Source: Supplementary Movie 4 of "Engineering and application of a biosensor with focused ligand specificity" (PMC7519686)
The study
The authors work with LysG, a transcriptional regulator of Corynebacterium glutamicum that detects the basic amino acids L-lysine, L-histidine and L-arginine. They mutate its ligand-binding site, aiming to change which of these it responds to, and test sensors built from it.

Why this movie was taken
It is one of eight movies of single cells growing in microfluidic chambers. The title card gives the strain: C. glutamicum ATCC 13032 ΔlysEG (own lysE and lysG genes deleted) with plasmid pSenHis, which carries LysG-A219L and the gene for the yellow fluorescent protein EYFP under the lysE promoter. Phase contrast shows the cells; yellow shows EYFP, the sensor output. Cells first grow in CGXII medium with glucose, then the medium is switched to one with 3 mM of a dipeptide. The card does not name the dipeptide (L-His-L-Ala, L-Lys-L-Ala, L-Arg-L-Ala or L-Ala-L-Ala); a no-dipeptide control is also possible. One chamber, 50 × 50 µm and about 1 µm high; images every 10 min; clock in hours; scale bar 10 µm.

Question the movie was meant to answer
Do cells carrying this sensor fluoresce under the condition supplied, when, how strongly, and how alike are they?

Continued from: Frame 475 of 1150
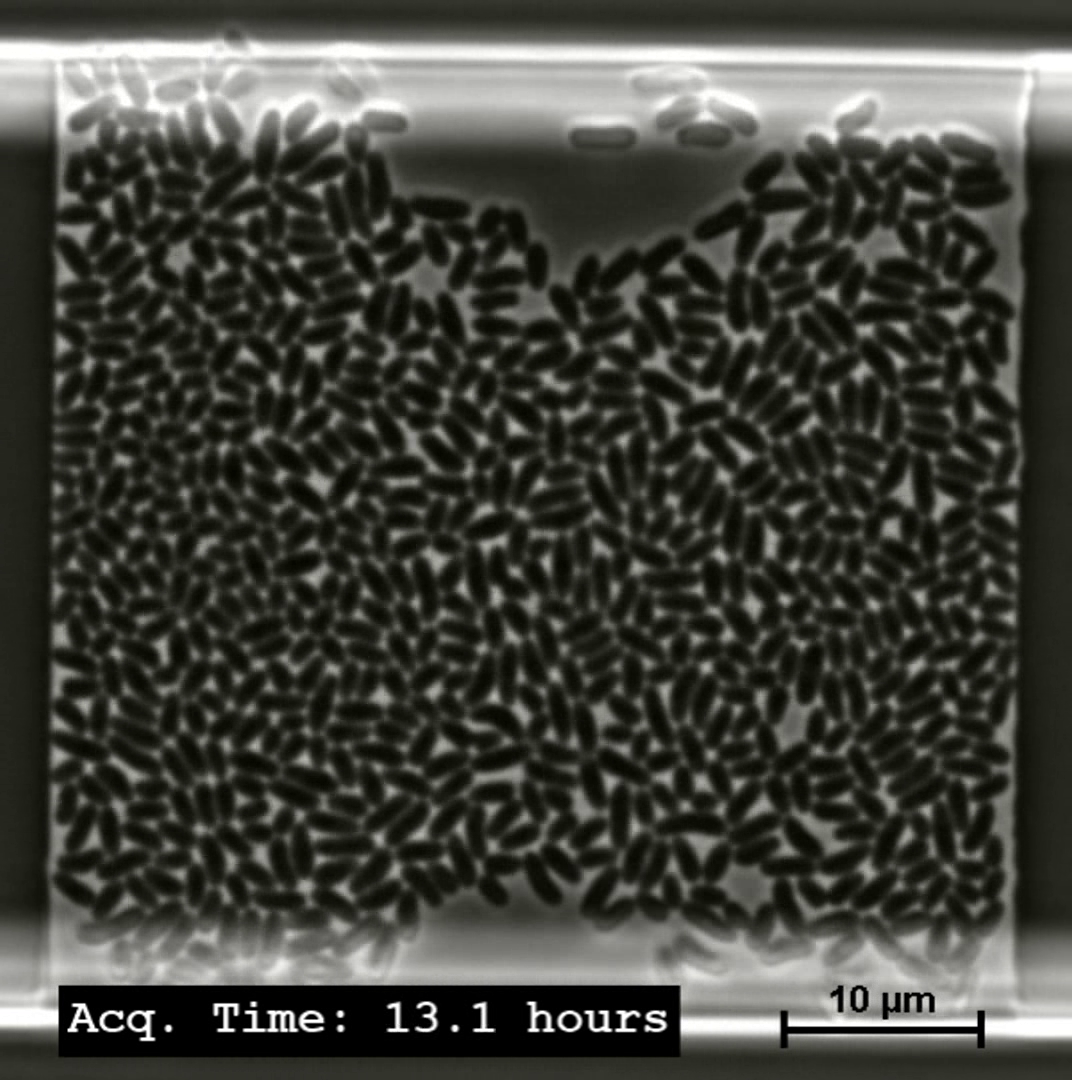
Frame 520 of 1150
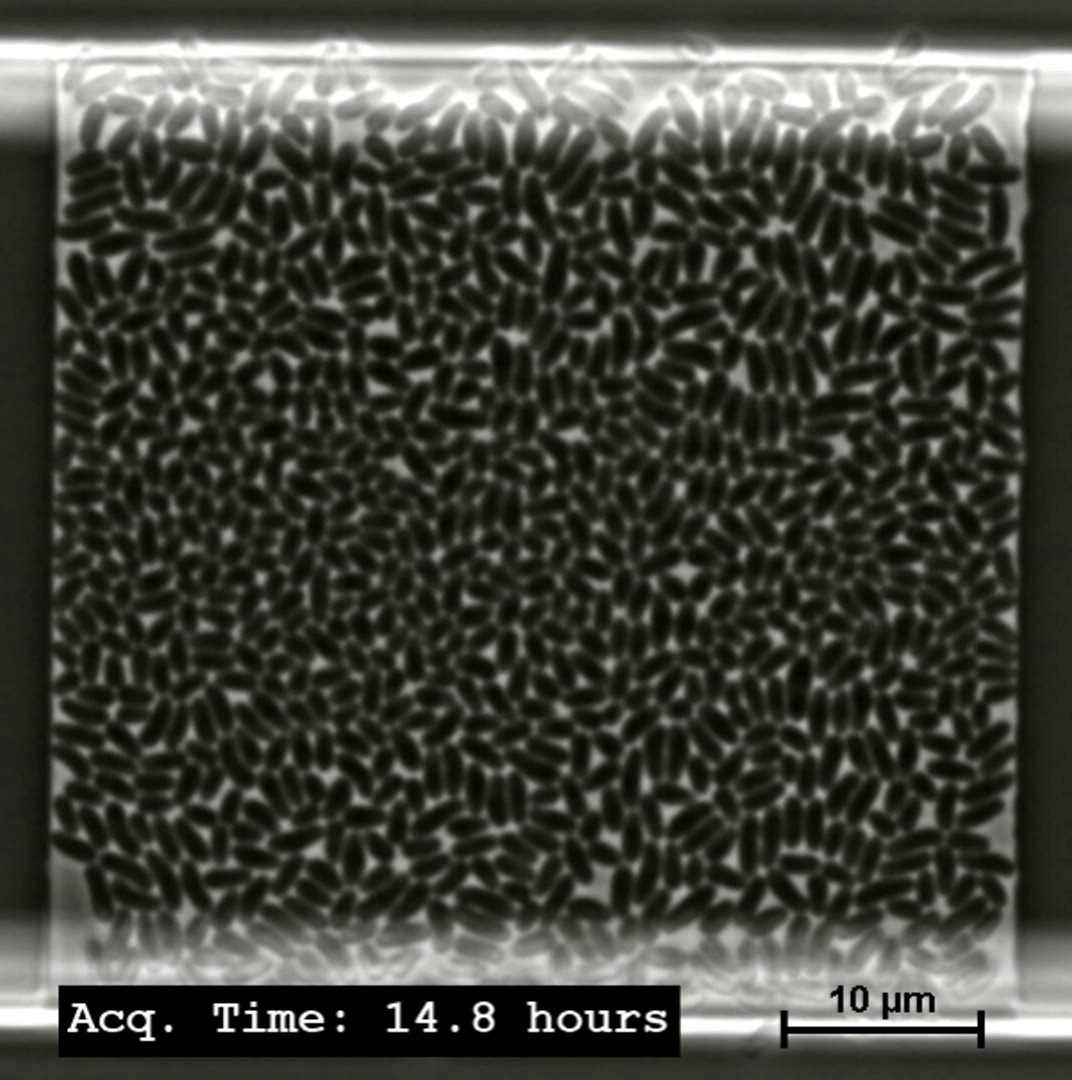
The sensor cells refill the chamber and then shift from expanding to overflowing. The large bay at the upper opening is mostly closed by 13.4 h and gone by 13.8 h. The sheet stays full for the next hour, while cells crowd past both ends and their arrangement keeps changing. Growth is therefore probably being balanced by loss into the supply channels, this time without a mass expulsion.

By 14.8 h the shortest cells form a band across the middle, with longer rods toward both openings; earlier, short cells were concentrated more to one side. A pattern matching the two supply ends strengthens the case for local conditions over inheritance. Outer cells probably consume nutrients before they reach the middle, favouring slower growth and smaller division size there, though pressure or slight tilting could also shorten the rods. A supplied dipeptide might meet the same gradient.

No EYFP is visible in either zone, so neither crowding nor the suspected nutrient shortage has visibly activated LysG-A219L.

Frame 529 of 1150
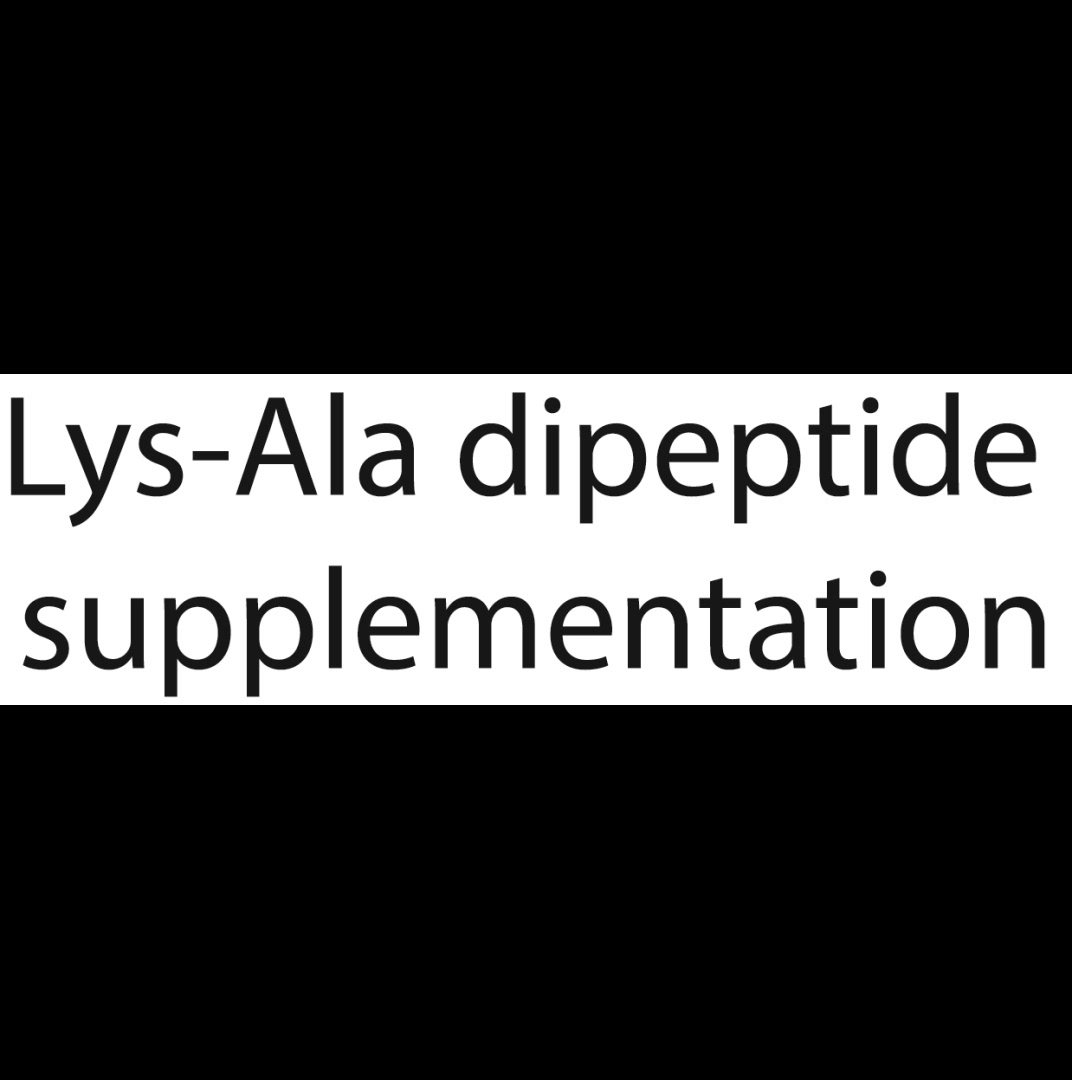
The sensor cells now face lysine, the natural LysG ligand that LysG-A219L was probably meant to ignore: the card names Lys-Ala, making this a specificity test. No cells are visible, so no response can be judged. If the card marks the switch, all the darkness up to 14.8 h is uninduced baseline, and the expulsion near 12 h was probably not triggered by the switch.

Once imported and split, Lys-Ala should release lysine that these cells cannot export through LysE. In other work, lysE-deficient C. glutamicum fed Lys-Ala accumulated lysine to extreme levels and stopped growing. Growth can therefore act as a second readout. Dark cells whose growth slows would suggest that lysine has accumulated without activating the regulator; dark cells that keep growing could simply have taken up little. EYFP would mean A219L still responds to lysine, at least at high levels, perhaps first in cells near the supply openings.

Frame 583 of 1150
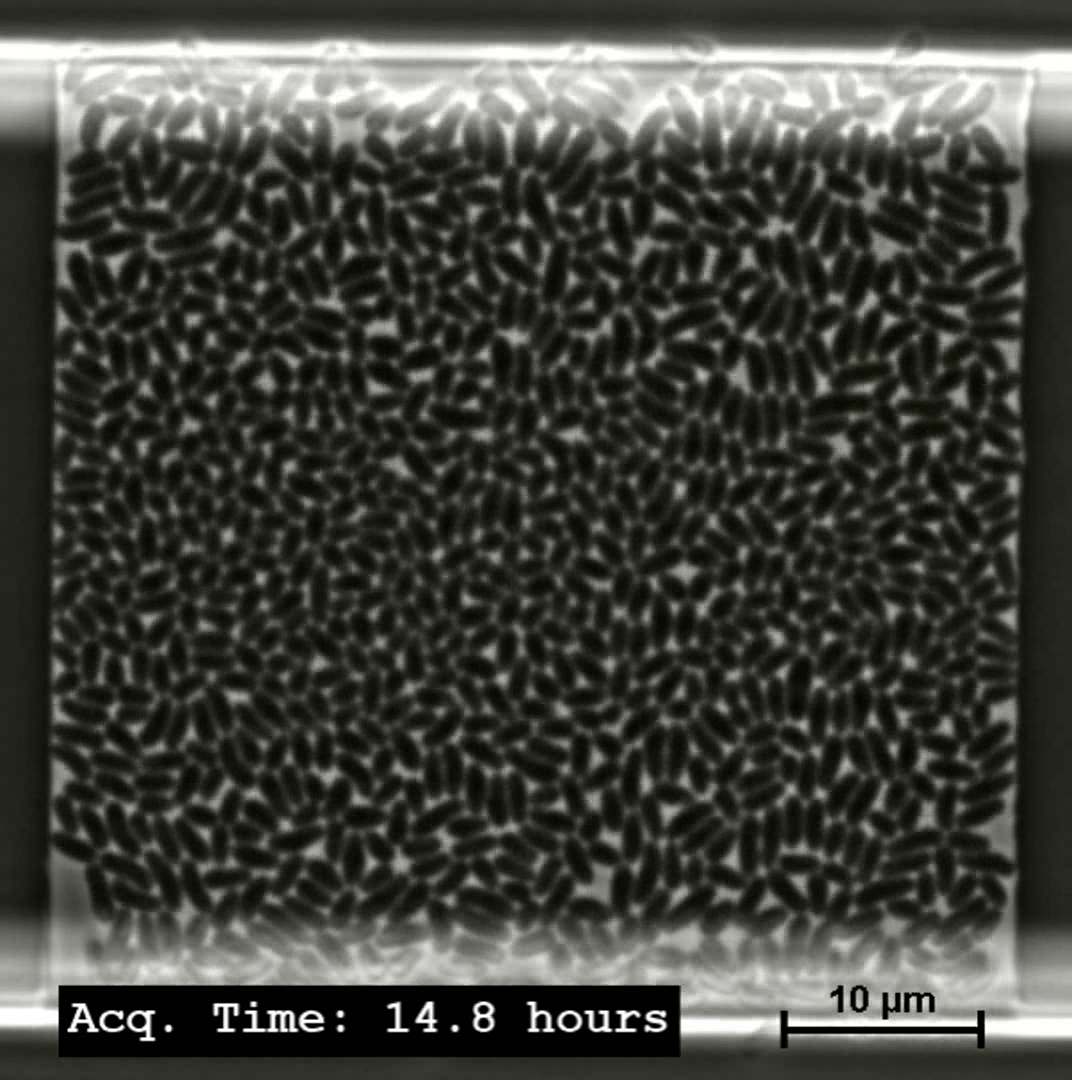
The sensor cells are at the starting point of the Lys-Ala test rather than partway through a response: the clock still reads 14.8 h, as before the card, so little or no biological time has passed. This supports placing the switch at about 14.8 h, though the medium's arrival at the cells cannot be seen. Their lack of visible EYFP is thus a baseline and says nothing yet about whether LysG-A219L ignores lysine, since uptake, hydrolysis, expression and EYFP maturation all take time.

The population enters the test crowded and uneven, with the shortest rods across the middle and longer ones toward both openings. If the longer cells are better fed and growing faster, they may meet the dipeptide first and also dilute any EYFP faster. Because the chamber is already full, a lysine-induced growth arrest would appear as less elongation, division, reshuffling and overflow, rather than as a smaller colony.

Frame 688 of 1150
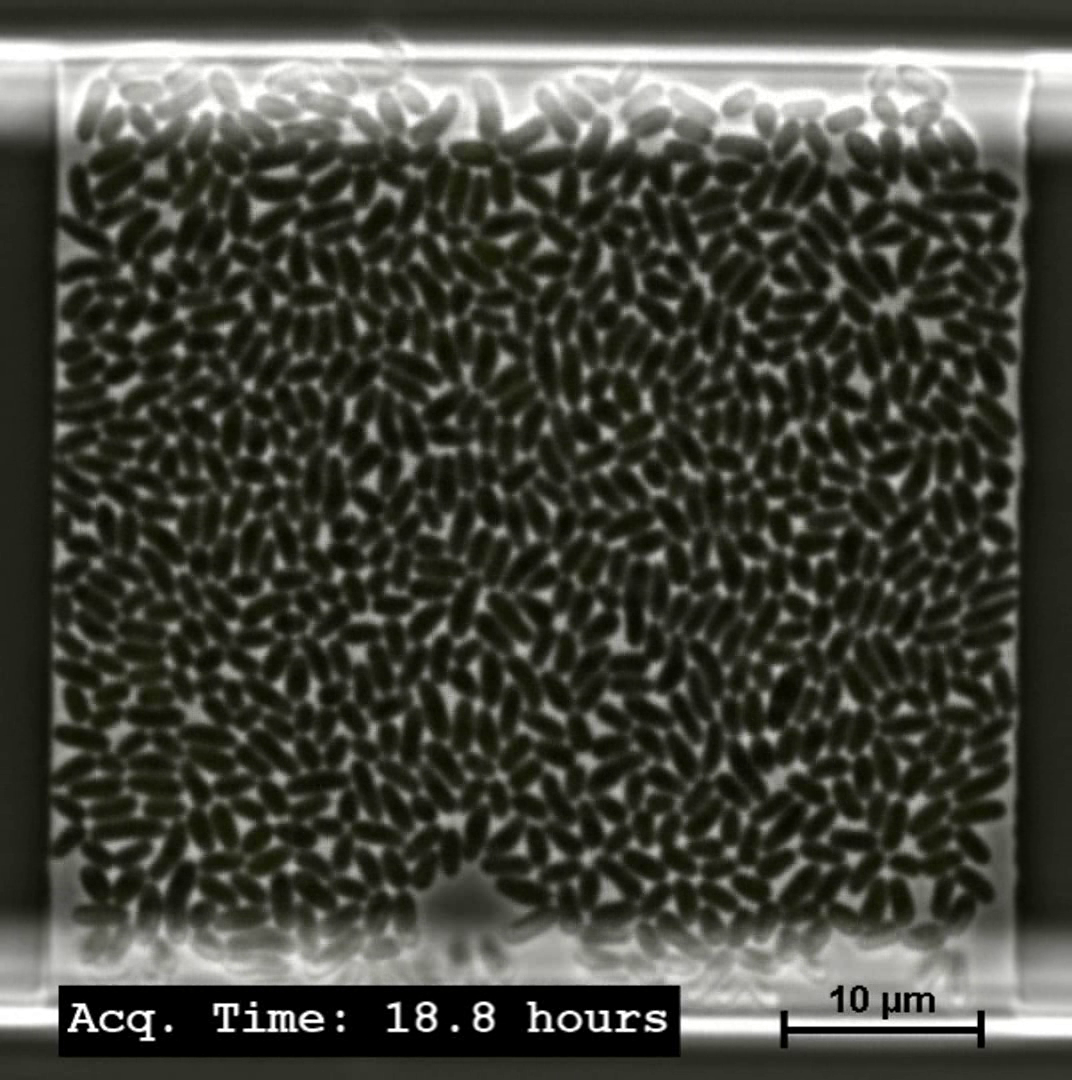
The sensor cells begin to make EYFP in this interval: the first weak signal rises above their own baseline at about 17.5-17.8 h, and by 18.8 h more than half of them exceed it. The signal is very faint, strongest in patches along one side wall, near the lower corners and near the upper opening, but present throughout the sheet. A lag of about 3 h after the presumed switch is long for transcription and EYFP maturation alone. In the same paper's companion movies, this sensor lights up within about 1.7 h on a histidine dipeptide, and the same host carrying pSenLys does so on Lys-Ala. Uptake and cleavage are thus unlikely to be the whole delay; lysine may have to build up further before LysG-A219L, probably binding it weakly, activates the promoter. Patchiness could reflect related cells or uneven uptake.

Growth has not visibly stopped, since cells keep rearranging and spilling from both ends, with small gaps opening at the margins. The short-celled middle band largely disappears as its rods become longer and thicker, supporting local conditions over inheritance. Outer cells may be consuming less, letting nutrients penetrate; the dipeptide may feed the interior; or division may lag behind elongation.

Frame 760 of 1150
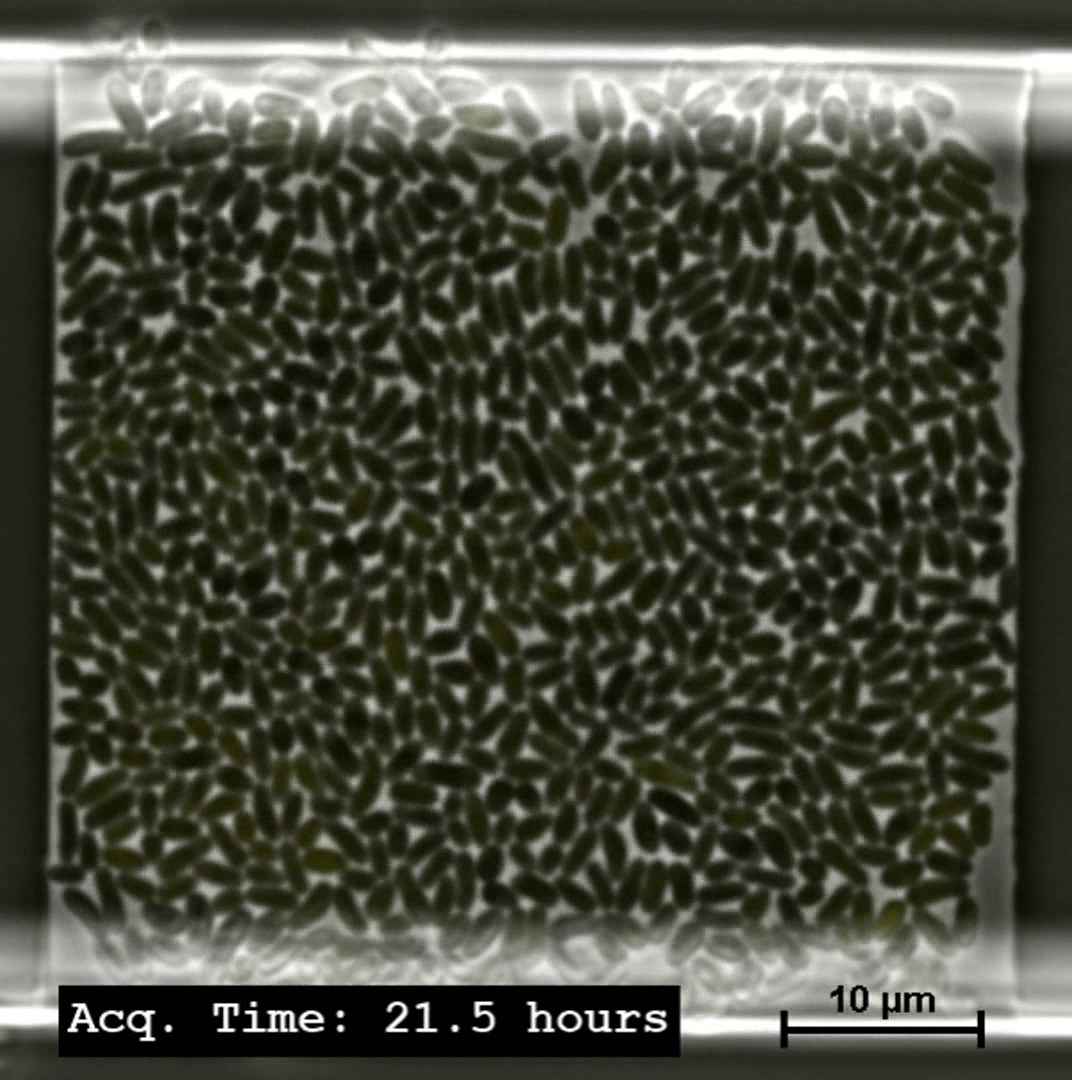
The sensor cells are now making a weak but real EYFP response, and nearly all of them share in it: between 18.8 and 21.5 h the faint signal rises across the whole sheet, so that by about 20.8 h almost every cell lies above its pre-switch level, though neighbours' glow may lift the dimmest, and a minority rise above the rest. The likely cause is that lysine trapped in cells without LysE reaches levels high enough for LysG-A219L to respond slightly, so the mutation has probably weakened lysine sensing without abolishing it. The same strain given Ala-Ala in a companion movie shows no such rise, which argues against crowding, time or the dipeptide's alanine as the cause. Slower dilution of basal EYFP could still contribute if lysine slows growth.

Brighter cells sit beside much dimmer ones, both in the interior and near the openings. A supply gradient alone cannot explain that, so differences in plasmid copy number, dipeptide uptake or growth are probable; small groups of brighter neighbours may share ancestry.

The cells still rearrange and refill gaps at both openings, so growth has not clearly stopped. Many are now visibly thicker, and fewer fit in the chamber, suggesting that enlargement is outpacing division or that accumulated lysine is drawing in water.

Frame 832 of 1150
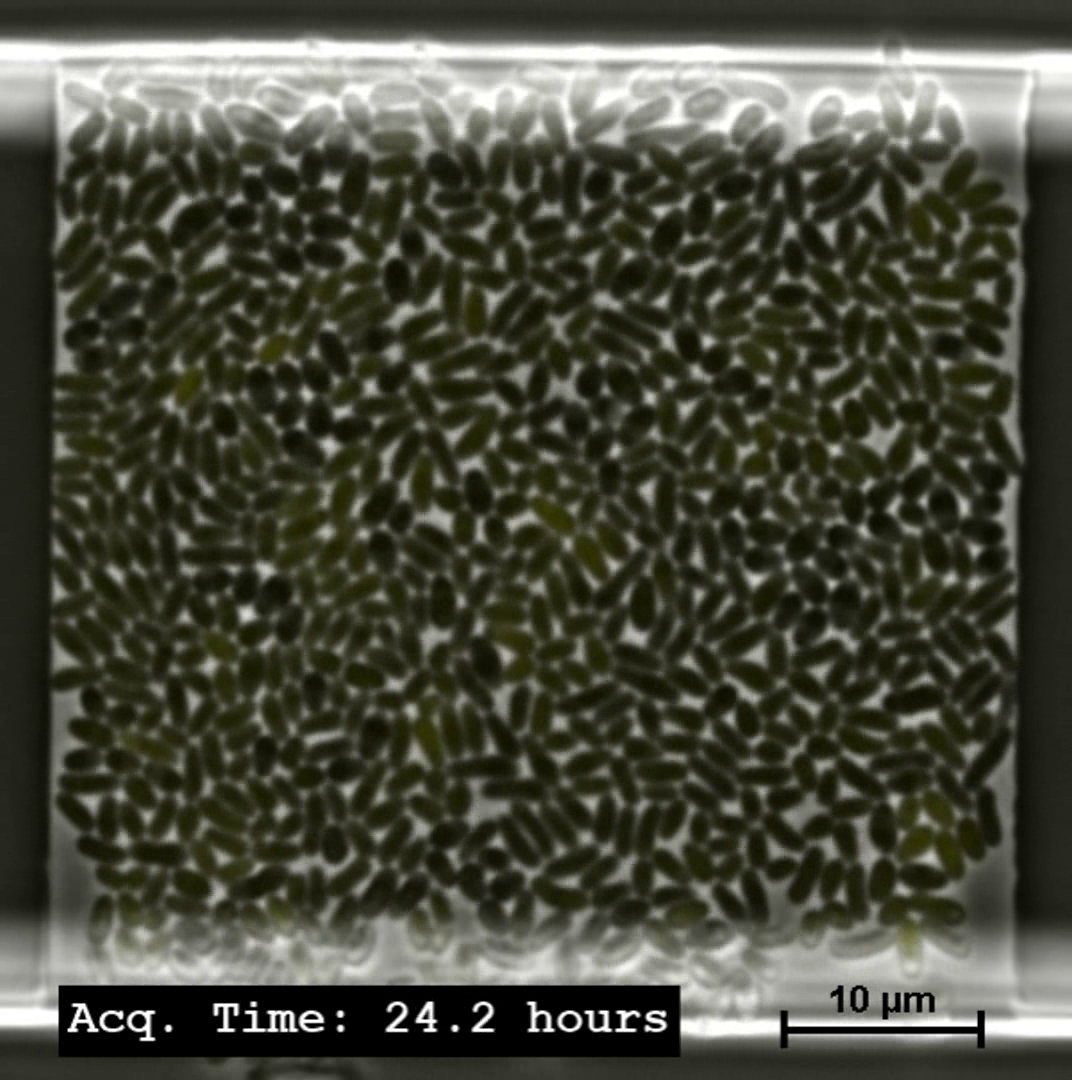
The sensor cells hold a weak, uneven EYFP response that rises only modestly from 21.5 to 24.2 h. More than nine hours after the presumed switch, most cells are dim and only a minority stand out. LysG-A219L therefore probably still responds to lysine, but poorly, with slow EYFP synthesis offset by dilution or simply limited by weak activation.

Brighter cells increasingly sit as small groups, notably an angled pair in the middle and a cluster in one corner by the lower opening. The pair stays together and bright from about 22.8 h, as expected if sisters share inherited EYFP and a similar plasmid load or uptake capacity, though common surroundings could also contribute.

Growth continues but may be slowing. A breach at the upper opening at 22.2 h closes by about 23.2 h, partly perhaps by repacking, whereas some interior holes and lower-corner gaps persist. A complete lysine-induced arrest is thus unlikely so far; partial inhibition remains possible.

